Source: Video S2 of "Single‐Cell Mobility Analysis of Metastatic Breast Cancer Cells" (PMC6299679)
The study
The authors built a microfluidic chip (PDMS on glass) that places single human breast cancer cells in separate parallel channels, measures how far each one migrates, and is designed so that chosen cells can be collected from individual outlets.

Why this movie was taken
It is part of the basic description of how the chip is operated. Cells had been on the chip for 18 h of migration; trypsin, an enzyme used to loosen attached cells, is then flowed in from the main inlet. The cell line is not stated for this video; the related figure uses MDA-MB-231. The view is greyscale transmitted light, with no colour marker, showing several parallel vertical channels. Channels are 30 µm wide and 15 µm high. Each has one tiny hook at mid-channel for holding a cell, and all hooks lie at the same horizontal level. No clock or scale bar is visible in the frames supplied; the frame interval and flow rate are not given.

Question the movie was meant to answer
How do the cells in the channels respond when trypsin is flowed in, in shape, attachment and position, and does this differ from cell to cell?

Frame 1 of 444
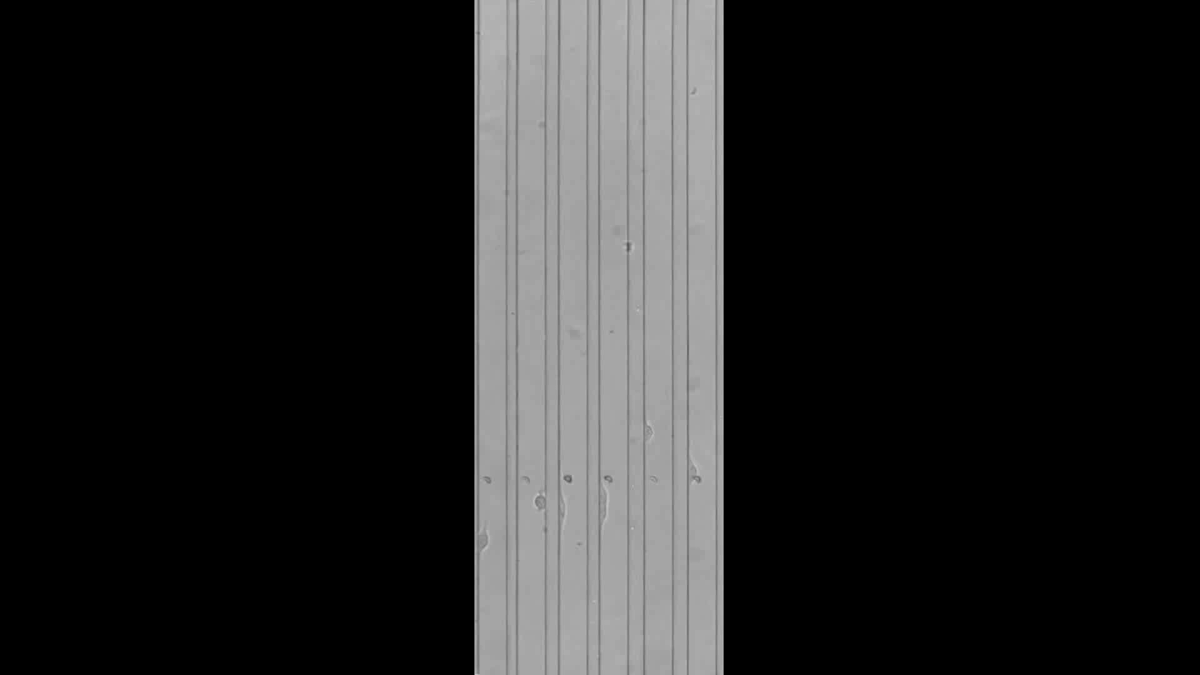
Each of the six channels holds one human breast cancer cell, probably MDA-MB-231, that was parked at the mid-channel hook and then left to crawl for 18 h. In such cells generally, integrins bind matrix proteins adsorbed on the glass and PDMS and couple them to actin, so adhesion and contractility together hold the cell spread and drive it along the surface. Trypsin should cut the matrix and the exposed parts of adhesion receptors; cortical tension, no longer resisted, would then pull the cell round, and flow could carry it off. The movie tests how quickly each cell gives way.

At this point the cells still look attached, with no sign yet that trypsin has acted. Five lie against a side wall with flattened or tapered bodies, most clearly the long, thin cell in the fourth channel, whose tails run along the wall. The cell in the second channel is already more compact and rounded, so it may be less firmly spread, though division or poor health could also explain that. Measured from the hooks, net displacement is small and varied: the first-channel cell lies farthest away, the fifth has gone the opposite way, and the sixth still touches its hook. Contact area, and so perhaps resistance to release, differs before treatment takes effect.

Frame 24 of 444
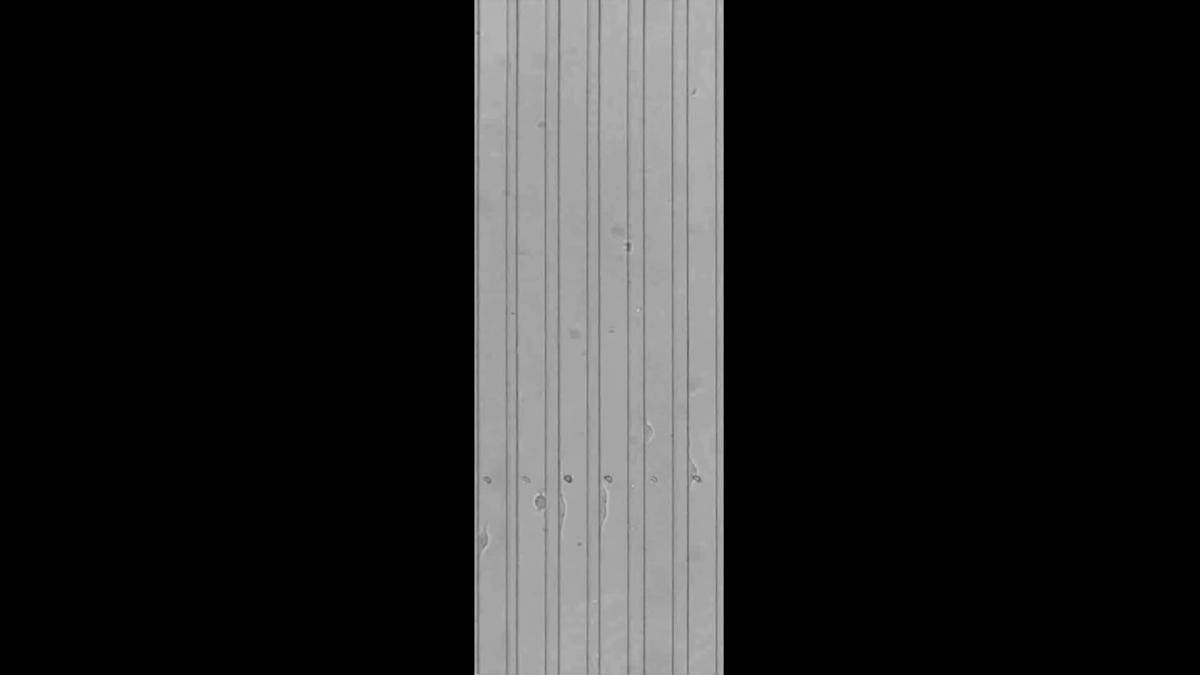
All six cells keep their grip over this interval. None has shifted along its channel, and the long cell in the fourth channel still has its tails drawn out along the wall, so enough adhesions remain to balance the contractile pull of its cortex. The compact second-channel cell also stays put. Its rounder shape therefore does not yet mean it is loose, although this is a weak test because nothing in the channels clearly shows how strong the flow is.

Either trypsin has not yet reached the cells, or it has begun cutting exposed proteins without freeing enough contacts to change cell shape. In cultured cells generally, rounding lags behind enzyme contact, because many bonds share the load and those beneath the cell are less accessible. These frames cannot separate the two explanations, and without a known frame interval the delay cannot be timed.

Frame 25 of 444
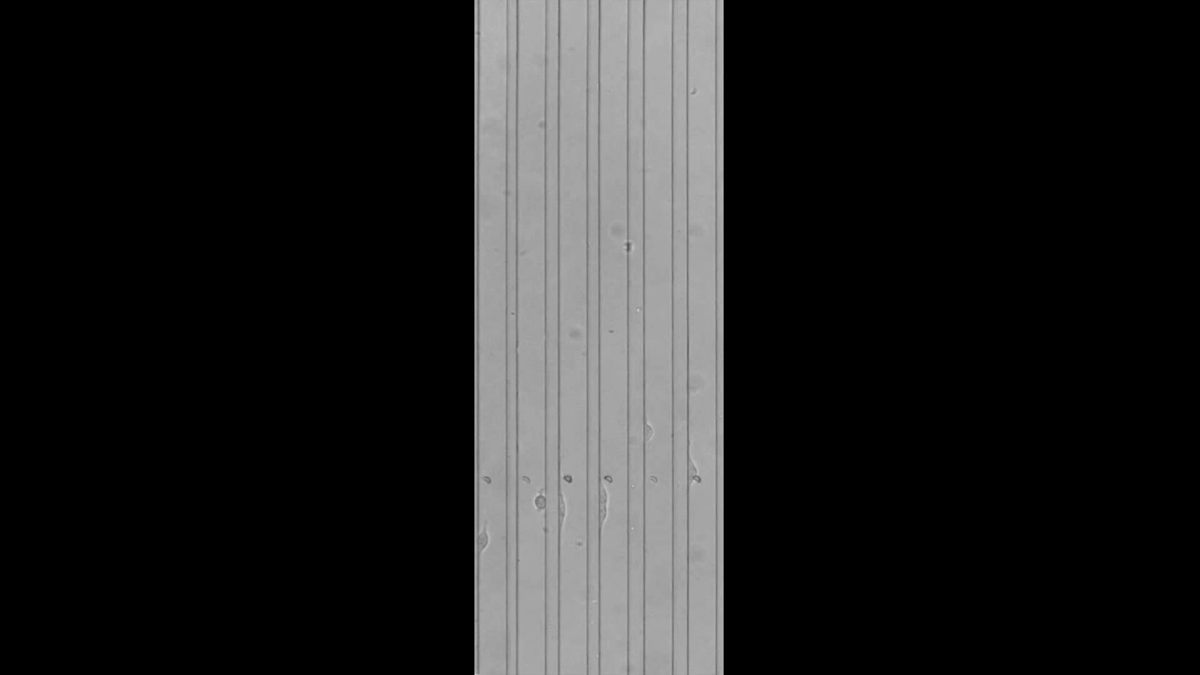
All six cells remain attached across this single-frame step, with no rounding, retraction or movement along the channels. The slightly crisper cell outlines reflect a change in image sharpness, so they are not evidence that the cells are pulling in their edges. The first- and sixth-channel cells still taper along the wall, and the fourth-channel cell keeps its long, spread body, so their remaining adhesions still bear the pull of the actin cortex.

The compact second-channel cell shows a small pale projection at the end nearest its hook. This could be a short protrusion or a membrane bleb, and since the earlier view was blurrier, it cannot be called a new response to trypsin. One frame is too short a step to reveal gradual loss of adhesion, so whether the enzyme has arrived remains open.

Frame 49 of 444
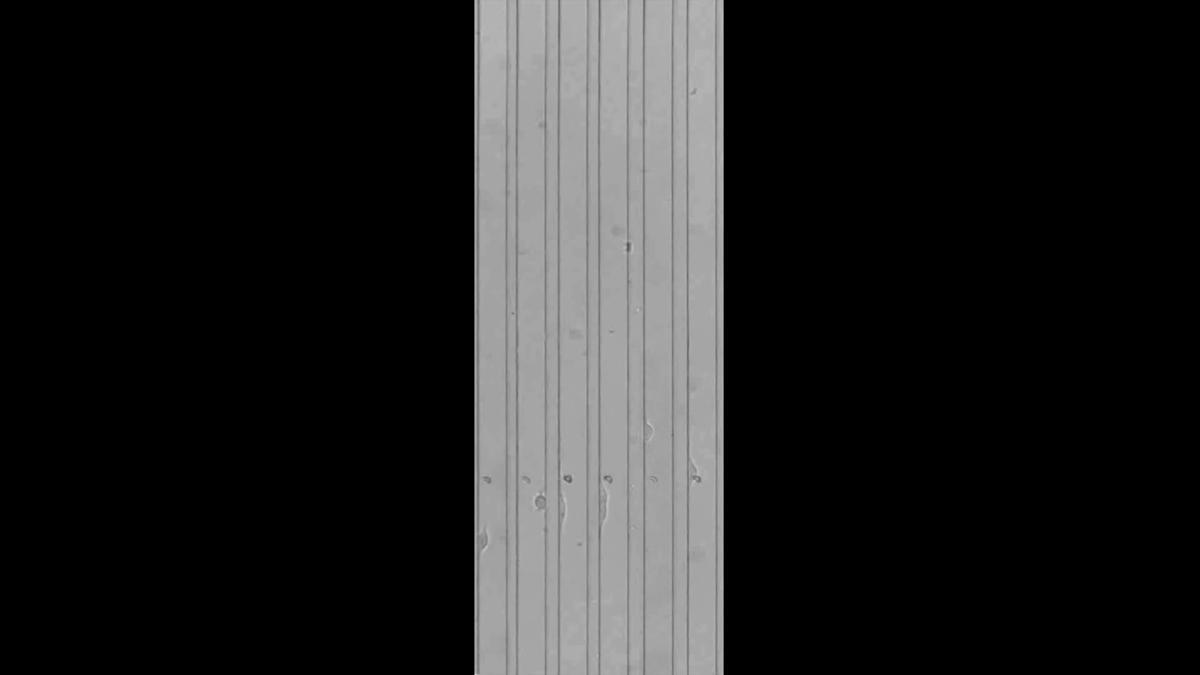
All six cells still hold on through this stretch, so adhesion continues to outweigh both cortical pull and any drag from the flow. None has moved relative to its hook. The fourth-channel cell remains drawn out along its wall, the third-channel cell stays long and thin, and the sixth-channel cell still tapers away from its hook. The first-channel cell's tail looks fainter, but fine detail has softened across the whole view, so this is not evidence of retraction.

The second-channel cell keeps its compact shape and the small pale projection facing its hook. A rapidly cycling bleb would probably have changed if these frames span a minute or more, but with the frame interval unknown, persistence alone cannot distinguish a bleb from a short protrusion or a remaining attachment. There is still no cell-to-cell difference in response to trypsin: the cells differ only in the shapes they started with.

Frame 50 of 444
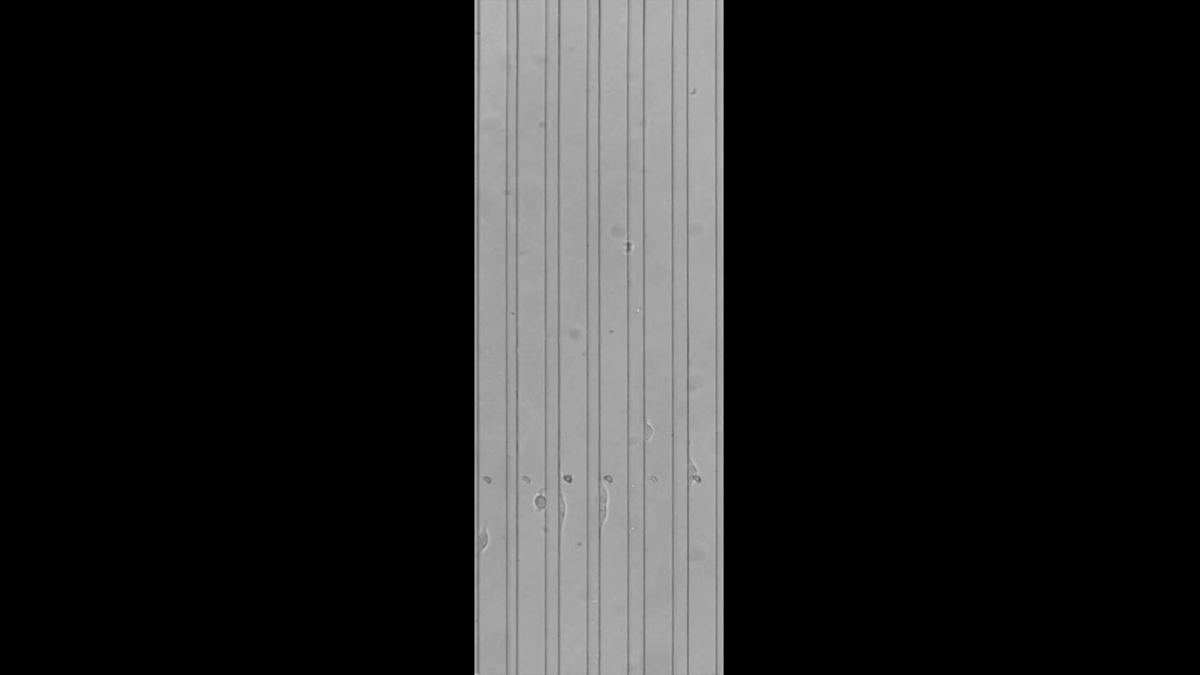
All six cells stay attached and in place over this single-frame step, so there is still no visible response to trypsin. The first-channel cell again shows thin, tapered ends along its wall now that the image is sharper. This supports the earlier reading that its tail had only faded from view: the cell has kept its extended contact with the wall and has not begun to retract.

The fourth-channel cell likewise keeps its drawn-out body and tails, and the second-channel cell keeps its compact form beside its hook. In spread cells generally, thin tails are often among the first parts to pull in when adhesions fail, so their persistence suggests that enough contacts remain to resist cortical tension. Some surface proteins may already be cut, but transmitted light would not show that until the cell's shape or position changed.

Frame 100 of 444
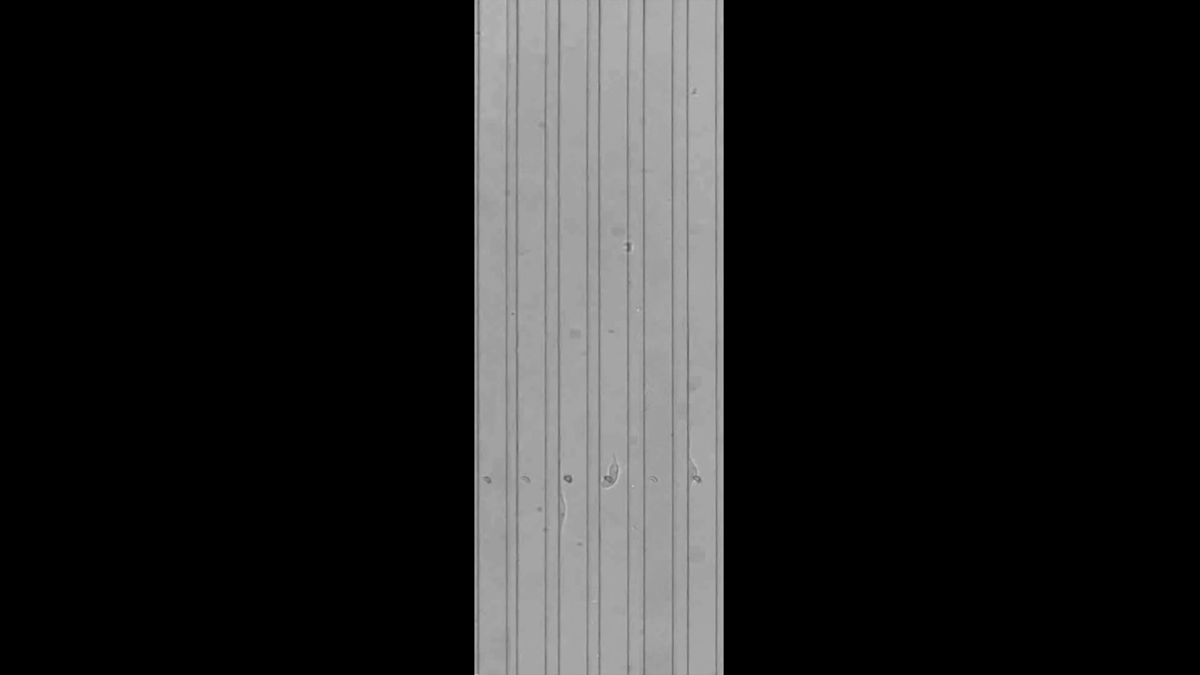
Trypsin is now visibly releasing the cells, one by one. The compact second-channel cell goes first. It creeps about 5 µm toward its hook, loses its thin attachments along the wall and becomes larger in outline and rounder, as a cell does when its cortex lifts it off the surface. It then leaves, and its round, out-of-focus body is seen in the same channel well beyond the hook, hundreds of micrometres along within a few frames. This supports the earlier suspicion that it was weakly spread. A small dark spot that had been a nub on its trailing edge stays behind, perhaps a torn-off membrane fragment or debris it had covered.

The first-channel cell next draws in its trailing end, leaves the wall and slides some 40 µm toward its hook as a shortened but still oval body before it disappears. The fifth then comes off whole, drifting away from its hook with its ends still extended, so it has not rounded. The fourth pulls in its far tail, swings off the wall and is swept to its hook, where it drapes, still elongated. Adhesion can therefore fail before the cortex has rounded the cell, with flow probably breaking the remaining bonds. The third and sixth cells still hold on, so the response clearly differs between cells; local flow or enzyme delivery may contribute.

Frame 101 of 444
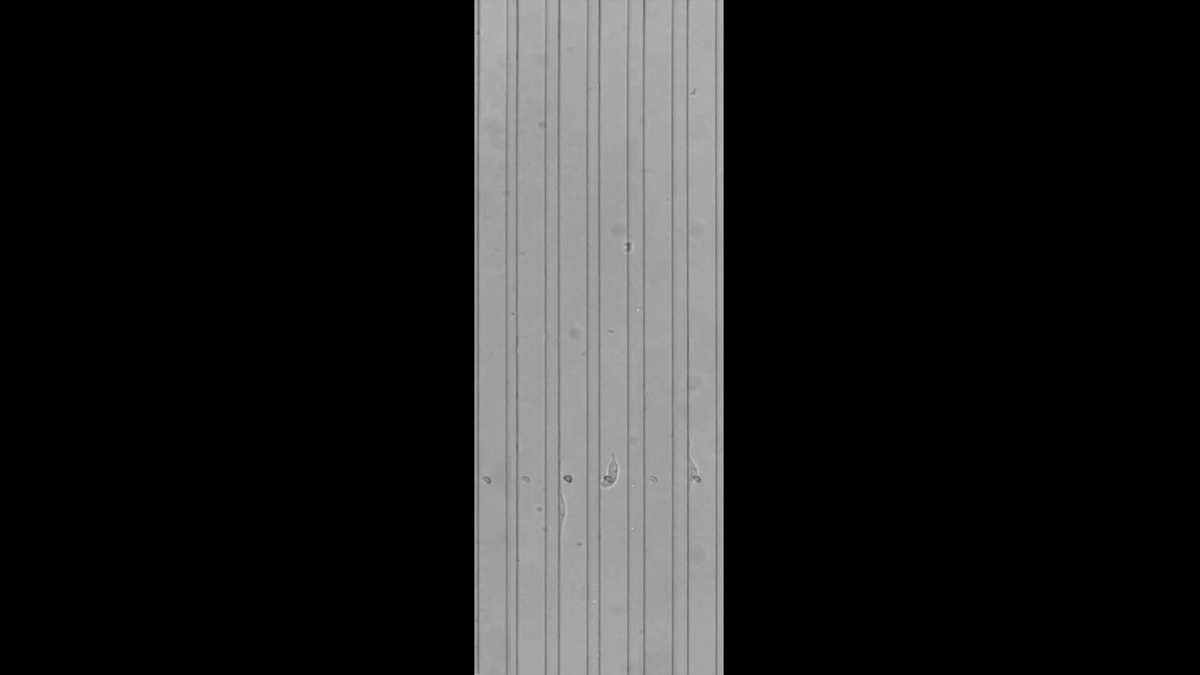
The release pauses over this single-frame step: no further cell detaches, and the three that remain keep their shape and place. The fourth-channel cell stays folded around its hook, its thin end pointing the way the freed cells went. Flow is probably pressing it against the post, so the hook may now be holding it as much as any remaining adhesion. It has not sprung into a ball, which suggests that cortical rounding is slower than a single frame or that the cell is still under tension from flow or leftover contacts.

The third-channel cell remains thin and flattened along its wall, and the sixth still tapers away from its hook, so both keep enough adhesion to resist. The dark spot left in the second channel has not moved either, so it is probably stuck to a surface, though whether it is cell material remains unknown.

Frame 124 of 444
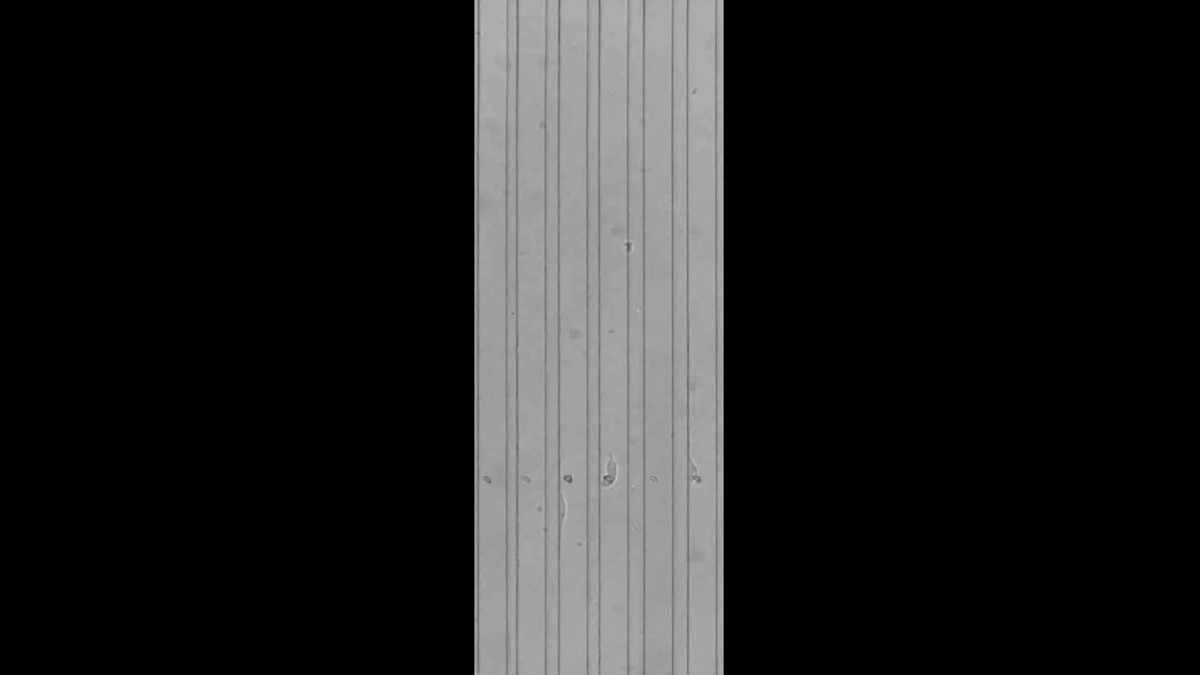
The system is in a lull: no further cell detaches, and none visibly rounds up. The third-channel cell stays thin along its wall and the sixth keeps its taper beside its hook, so both still have enough contacts to resist cortical pull and flow. These holdouts have now outlasted the main burst of release, which strengthens the case for real cell-to-cell differences in resistance, though slower flow or less trypsin in their channels could give the same result.

The fourth-channel cell remains caught on its hook with its thin end still extended, but it is not quite at rest: that end has swung about 2 µm toward the wall it came from, as if the cell were slowly settling around the post. Its persistent elongation weakens the idea that rounding was delayed only briefly. More probably, flow against the hook or a remaining contact keeps the cell stretched, or its cortex contracts slowly. Fading of the fine detail inside it accompanies softening of the whole image, so it says nothing about the cell's health.

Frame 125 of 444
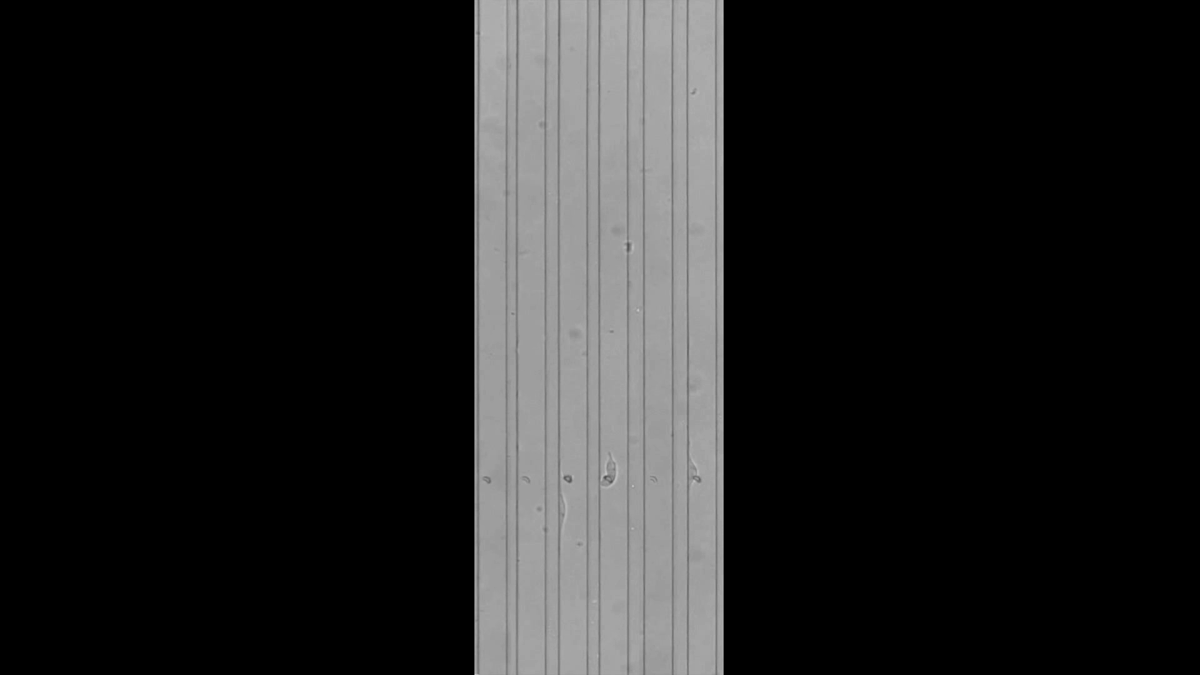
None of the three remaining cells gives way over this single-frame step. The third-channel cell still lies flattened along its wall, and with the image sharper again its thin ends can be followed further, one of them back toward the level of its hook. The sixth-channel cell likewise keeps a fine tail along the wall beyond its hook. Both therefore still have long, thin contacts with the wall, and if those are adhesive they would share the load and help explain why these cells have outlasted the others.

The fourth-channel cell stays bent around its hook with its thin end extended. Its internal texture is clear again and its outline smooth, with no obvious blebs, which supports the earlier view that the fading came from the image rather than from damage. The sharper view places the thin end another micrometre or so toward the wall, in line with the slow swing already noted, so the cell is probably being worked gradually around the post and is not held in a fixed balance.

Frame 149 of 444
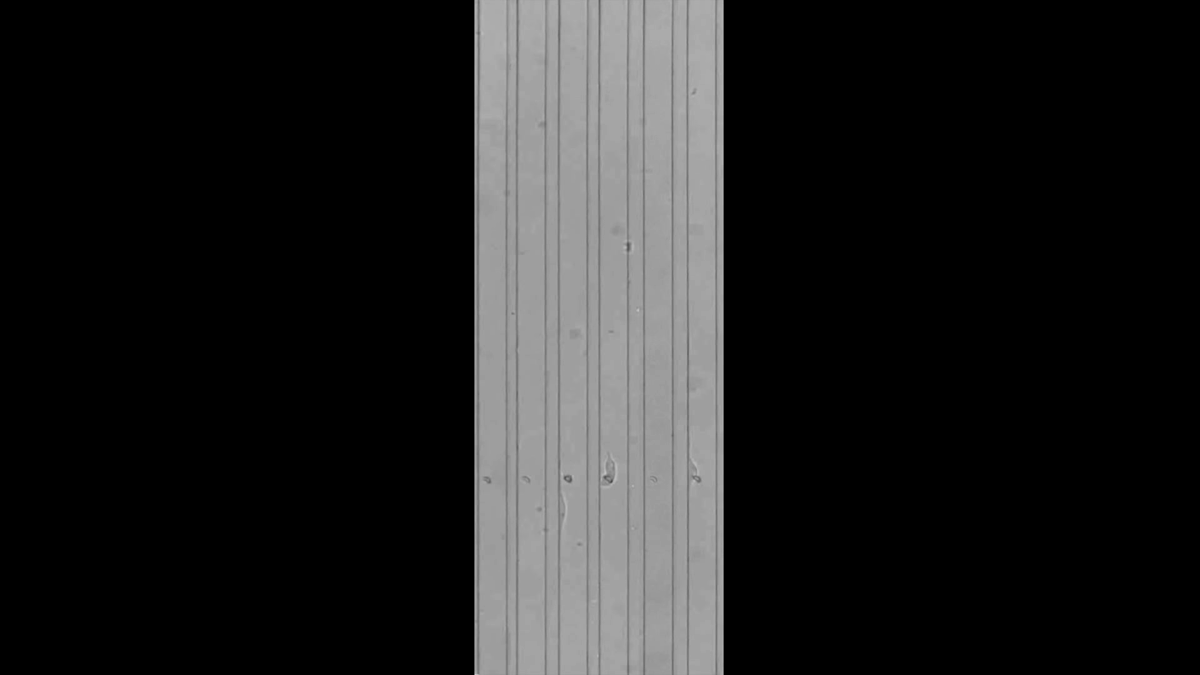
The three remaining cells all stay in place through this stretch, with no detachment or rounding. The third-channel cell keeps its thin, bowed body against the wall, and the sixth still tapers from the wall to its hook. The loss of its finest tail from view goes with softer image detail, so it is not evidence of retraction.

The fourth-channel cell straddles its hook, with a small lobe on one side and its thin end extended on the other. The thin end keeps its length but swings a further micrometre or so toward the wall. Such slow creep suggests the hook carries much of the load while flow, or the slow loss of a leftover adhesion, lets the cell shift around it.

Release so far has come as a burst followed by a plateau. A faint streak races along the fourth channel from the inlet side to far beyond the hook between two consecutive frames, so flow continues there and is fast. The holdouts in the other channels may have more or better-shielded contacts, but nothing reports the flow past them, so their persistence alone cannot prove stronger adhesion.

